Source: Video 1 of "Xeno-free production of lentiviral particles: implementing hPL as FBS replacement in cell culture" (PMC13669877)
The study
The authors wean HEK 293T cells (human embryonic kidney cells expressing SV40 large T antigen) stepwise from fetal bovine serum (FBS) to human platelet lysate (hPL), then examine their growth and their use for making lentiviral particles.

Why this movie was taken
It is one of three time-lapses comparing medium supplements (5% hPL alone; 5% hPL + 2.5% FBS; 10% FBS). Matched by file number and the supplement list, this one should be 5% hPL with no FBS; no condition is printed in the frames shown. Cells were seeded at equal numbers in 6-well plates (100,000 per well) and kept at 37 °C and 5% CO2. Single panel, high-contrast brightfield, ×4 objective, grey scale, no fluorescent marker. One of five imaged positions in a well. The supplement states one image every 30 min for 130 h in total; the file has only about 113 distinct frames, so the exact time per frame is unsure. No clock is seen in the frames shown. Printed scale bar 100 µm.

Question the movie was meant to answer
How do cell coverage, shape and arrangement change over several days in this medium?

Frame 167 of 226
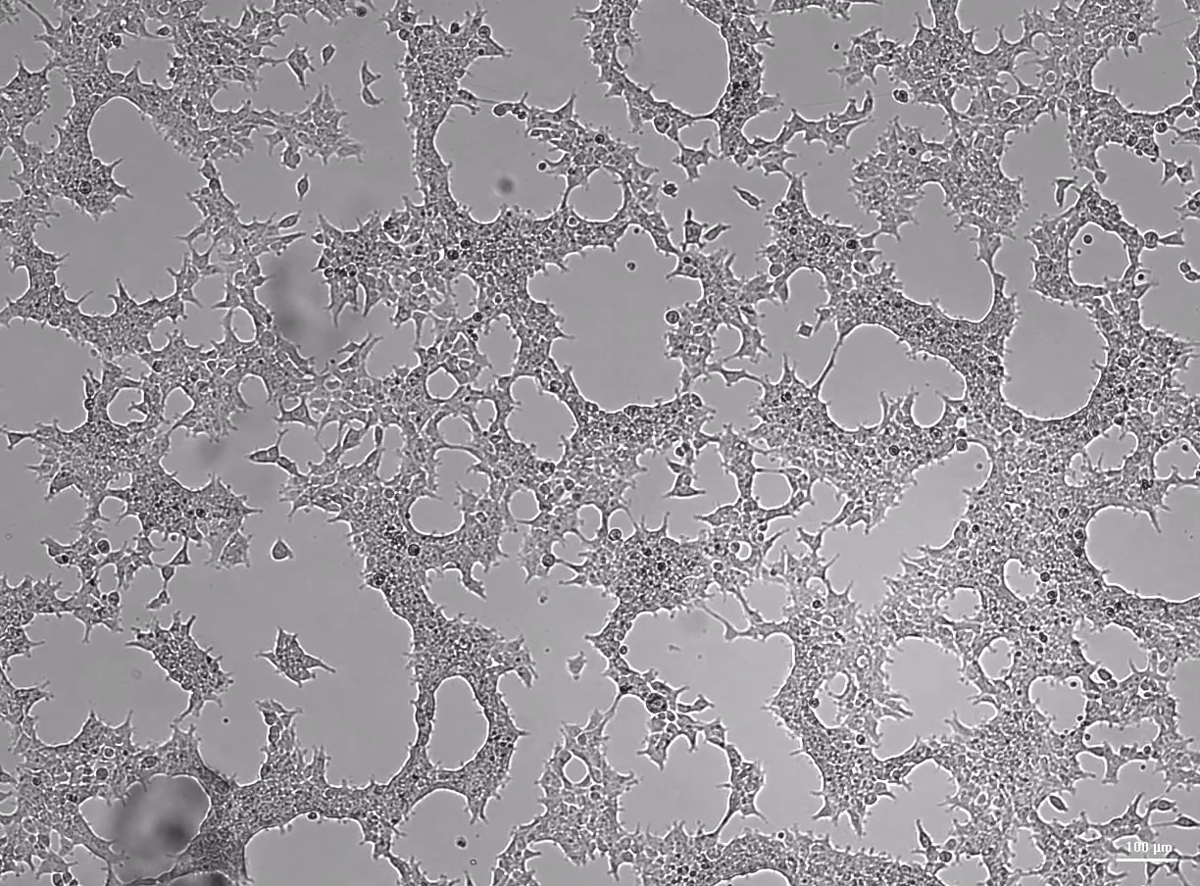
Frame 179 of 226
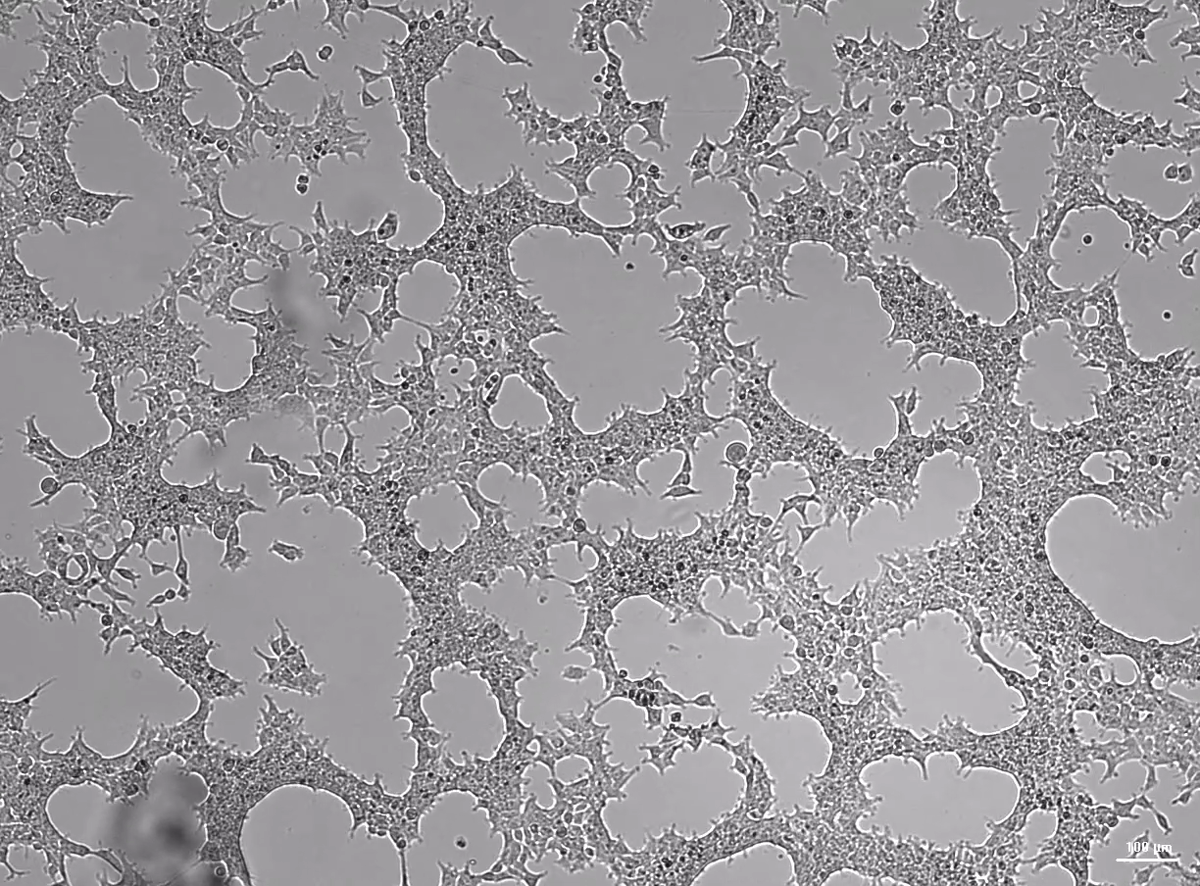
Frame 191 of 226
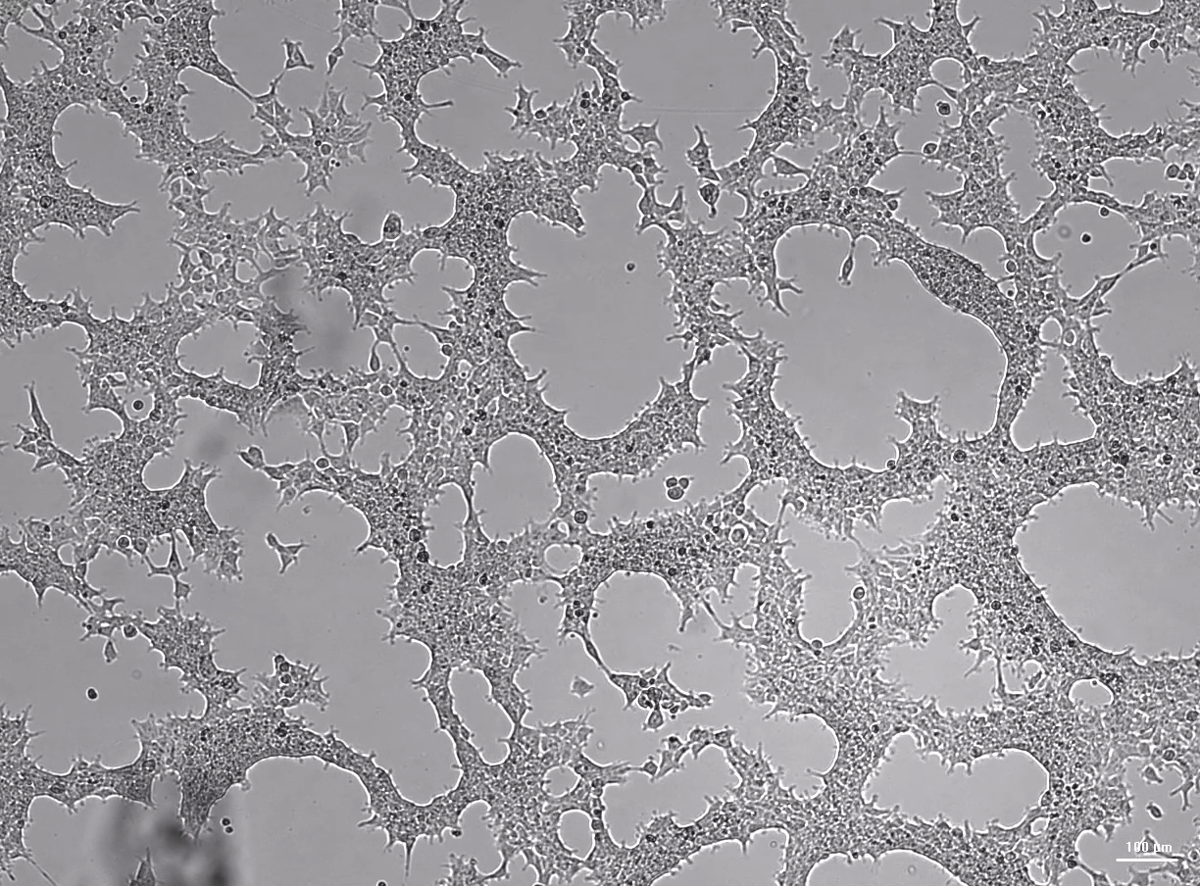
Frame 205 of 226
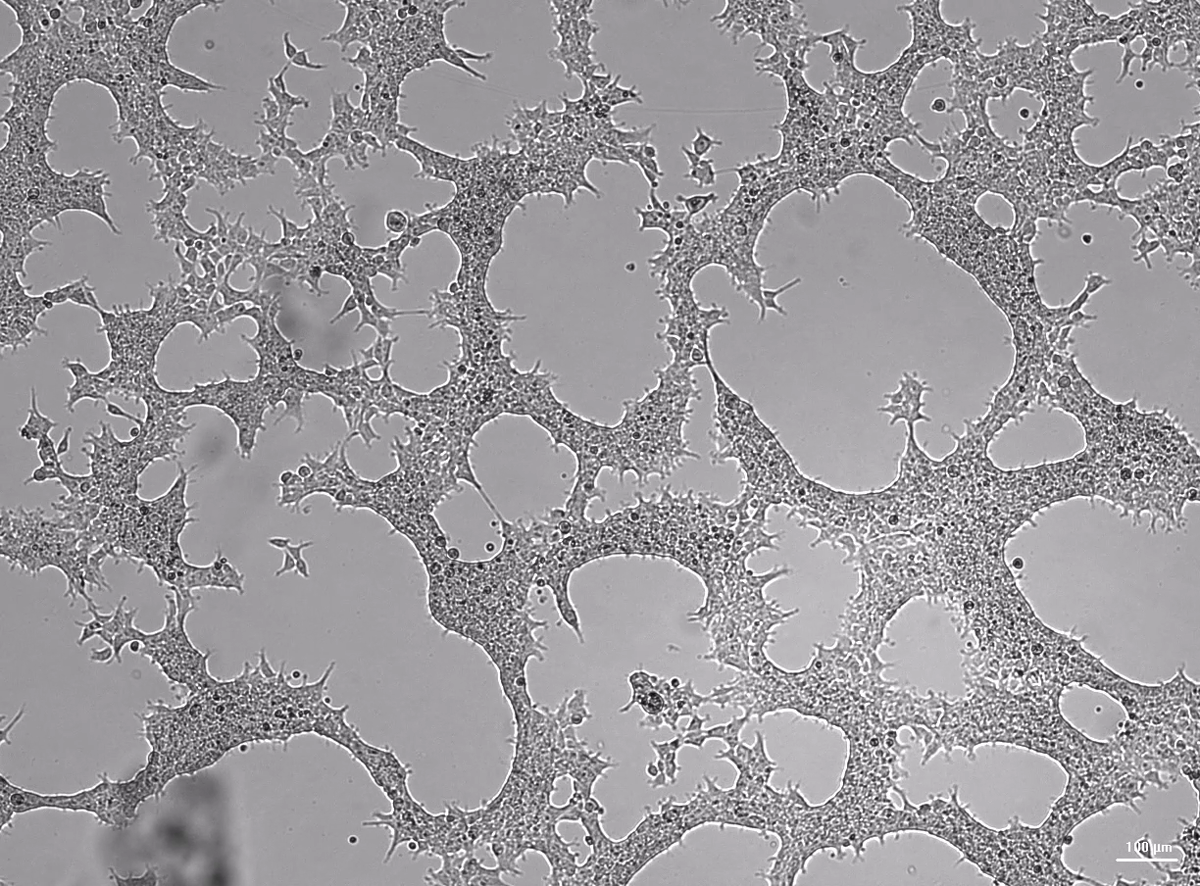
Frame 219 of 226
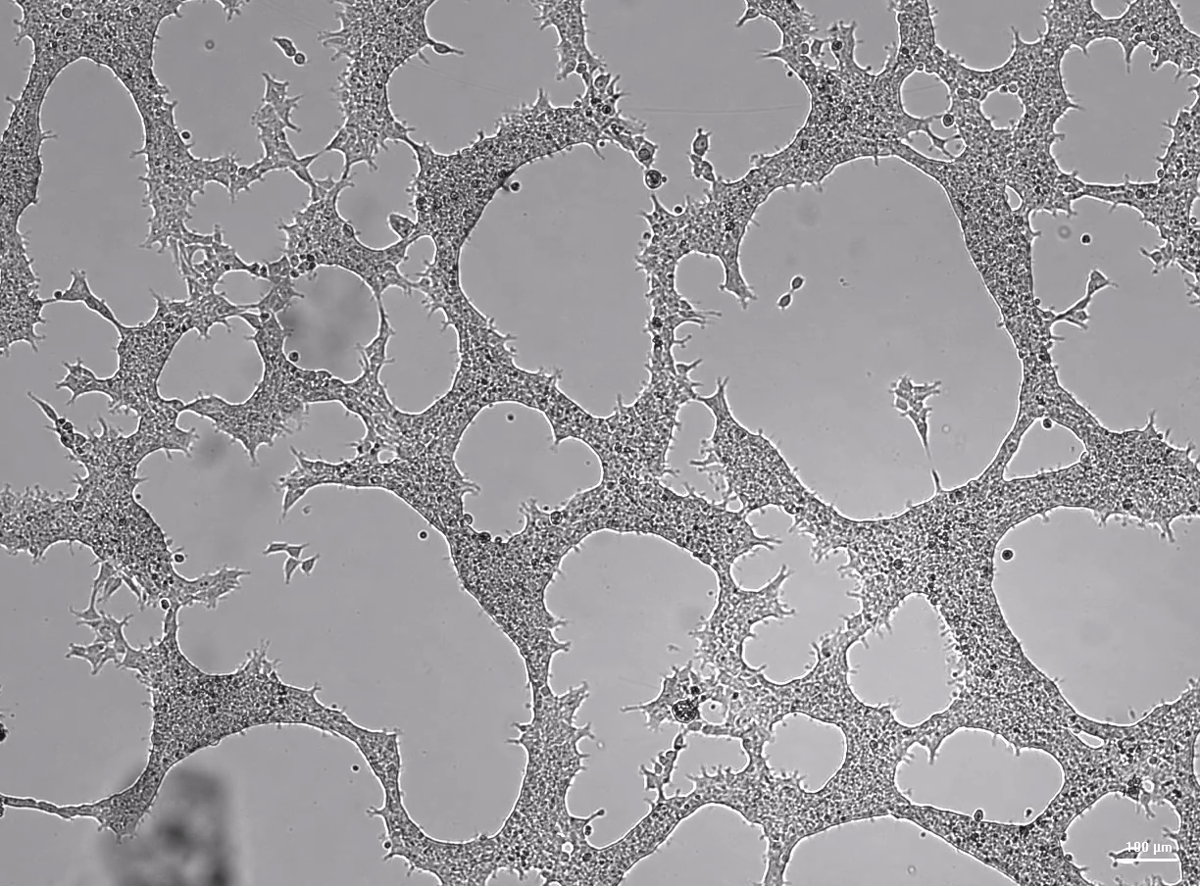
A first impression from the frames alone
Gap fate depends on size: small gaps tend to close while large ones grow, at the same time and in the same tissue. Seen and measured in my earlier notes: gaps under about 7,000 µm² often shrank or closed, gaps over about 27,000 µm² never closed, and late in the movie most large gaps grew. Established: hole nucleation in dewetting films and epithelia can have a critical size set by rim tension, curvature and protrusion. Inference: the network may be in a two-outcome regime, with a threshold that could drift downward as the culture ages. Such a threshold would be a simple mechanical readout for comparing media. Successive observations of one gap are not independent, so the effective sample is smaller than the counts suggest.

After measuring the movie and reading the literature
Late on, big gaps grow, small gaps shrink
In one field of kidney cells grown on human platelet lysate without bovine serum, the cell layer pulls back near the end of the recording, and only then do larger gaps mostly widen (13 of 16) while smaller ones mostly shrink or close (14 of 20).

What could not be tested comes first. There is one field of the hPL-only culture, with no replicate, no drug and no force measurement, so neither a mechanical threshold nor its cause can be settled.

The layer in platelet lysate alone spreads, then pulls back: coverage peaks at 65% near frame 157 and ends at 43%, while the two serum-containing cultures reach 93% and 99%. The source paper already reports the late decline and attributes it to cell shrinkage.

The first reader said that from frame 167 to 221 small gaps close while large ones grow. Both do occur together. Over that interval 19 of 43 gaps below 3,000 µm² closed, and none of 36 larger ones. But closure must favour small gaps at any edge speed. Also, 22 of the 43 small gaps ended with more empty area, and 25 of 26 gaps above 7,000 µm² had merged. Size did not significantly predict growth over the whole interval, nor over 197→225.

In shorter windows a size effect appears late. It is absent at 161-185 (rho 0.00 twice), then 0.35 at 197→209 and 0.46 at 209→221, beyond a null allowing for small gaps being unable to shrink below zero. In the last of these windows 6 of 20 small and 13 of 16 large gaps grew; among unmerged gaps, 0 of 10 and 10 of 11. Resampling blocks of the field keeps rho above zero, and running the movie backwards flips its sign, so it is directional change. The overlapping final window, 213→225, is weaker (rho 0.34, p=0.051). The crossover lies near 6,000-10,000 µm²; earlier none can be fitted, so downward drift is unsupported. Coverage, wall width, neighbour size and outline do not absorb it late.

In the serum cultures 0 of 17 large gaps grew at 209→221.

Why small gaps shrink is open. Concave edges advance, which suggests curvature-driven filling, but in this movie they advance about as much when time is reversed, so turnover of protrusions could produce that pattern. What clearly has a direction is the retreat of straight edges around large gaps. Net retraction is seen; curvature and tension are inferred.

The nearest paper, on Matrigel networks, describes holes enlarging and merging as narrow cords break; a critical gap diameter is known for keratinocytes over non-adhesive patches. What remains is a modest case: a size dependence appearing late in one retracting field. Tracking the other four positions and replicates is the needed next step.

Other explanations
1. Two-outcome threshold drifting downward with age (first reader): about 10%. For: a crossover can be fitted in the last two windows. Against: slope CIs include zero in the three earlier windows, so drift cannot be measured.
2. Geometry alone (small gaps vanish first at any edge speed): about 10% as the whole story. For: it accounts for closures before frame 185 and in S2/S3. Against: floor null p=0.002 and 0.001 at 197-221, opposite signs by size, and surviving small gaps also shrink.
3. Merging by wall rupture as main driver: about 20%. For: 25/26 large and 23/43 small gaps merged over 167→221; long-window size effect vanishes. Against: unmerged gaps at 209→221, 0/10 small and 10/11 large grew.
4. Symmetric fluctuation or regression to the mean: <5% for the late size effect (rho flips), but likely for much of the local-shape ordering in S1.
5. Local density, wall width or neighbour size: about 5% late. In long windows area CIs span zero; wall width and coverage carry weight at 167→221. Coverage is only a proxy for density.
6. Segmentation or drift artefact: <2%.

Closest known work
Nearest: PMC6834294 (opened at passages). Cells on Matrigel contract into networks; narrow clusters break, holes enlarge and merge, mean hole area rises tenfold in a day, and in its model a population of small holes remains. Same: coarsening network. Differs: tearing gel; no per-hole size-versus-fate rule in the passages read.
PMC4309897 (opened at passages). HaCaT gaps over non-adhesive patches always close at 100 µm diameter, about 20% at 150 µm, none at 200 µm. Same: size decides closure. Differs: imposed gaps; large ones stall rather than grow.
PMC6458407 (opened at passages). Simulated membrane pores above a critical radius grow, below it close. Same rule, not cells.
PMC10008632 (opened at passages). Smooth muscle layers open and expand holes once contraction beats adhesion. No size threshold in passages read.
PMC13469578 (opened at passages). Hole growth in simulated monolayers tracks rim cell alignment.
PMC12527913, PMC4510701 (openings only): curvature and geometry govern edge migration.
Left as new: a size dependence of gap motion that appears late in an unpatterned HEK 293T field as it retracts.

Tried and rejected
Long windows (167→221, 197→225): no significant size effect. Component tracking alone: most large gaps merge or split. 'Over 27,000 µm² never closed': true (0/7) but expected at modest edge speed. Threshold drift: not measurable before frame 197. Curvature-driven filling: proposed in my first draft, lowered after the time-reversal control, which shows similar concave advance backwards in S1. Neighbour size: does not absorb the late effect. Spatial position: CIs span zero. Segmentation thresholds 0.03/0.05/0.08: 209→221 holds (p 0.001-0.031); 197→209 weaker at 0.03. Late windows 201, 209 and 213 overlap and are not independent confirmations; five disjoint windows were tested.

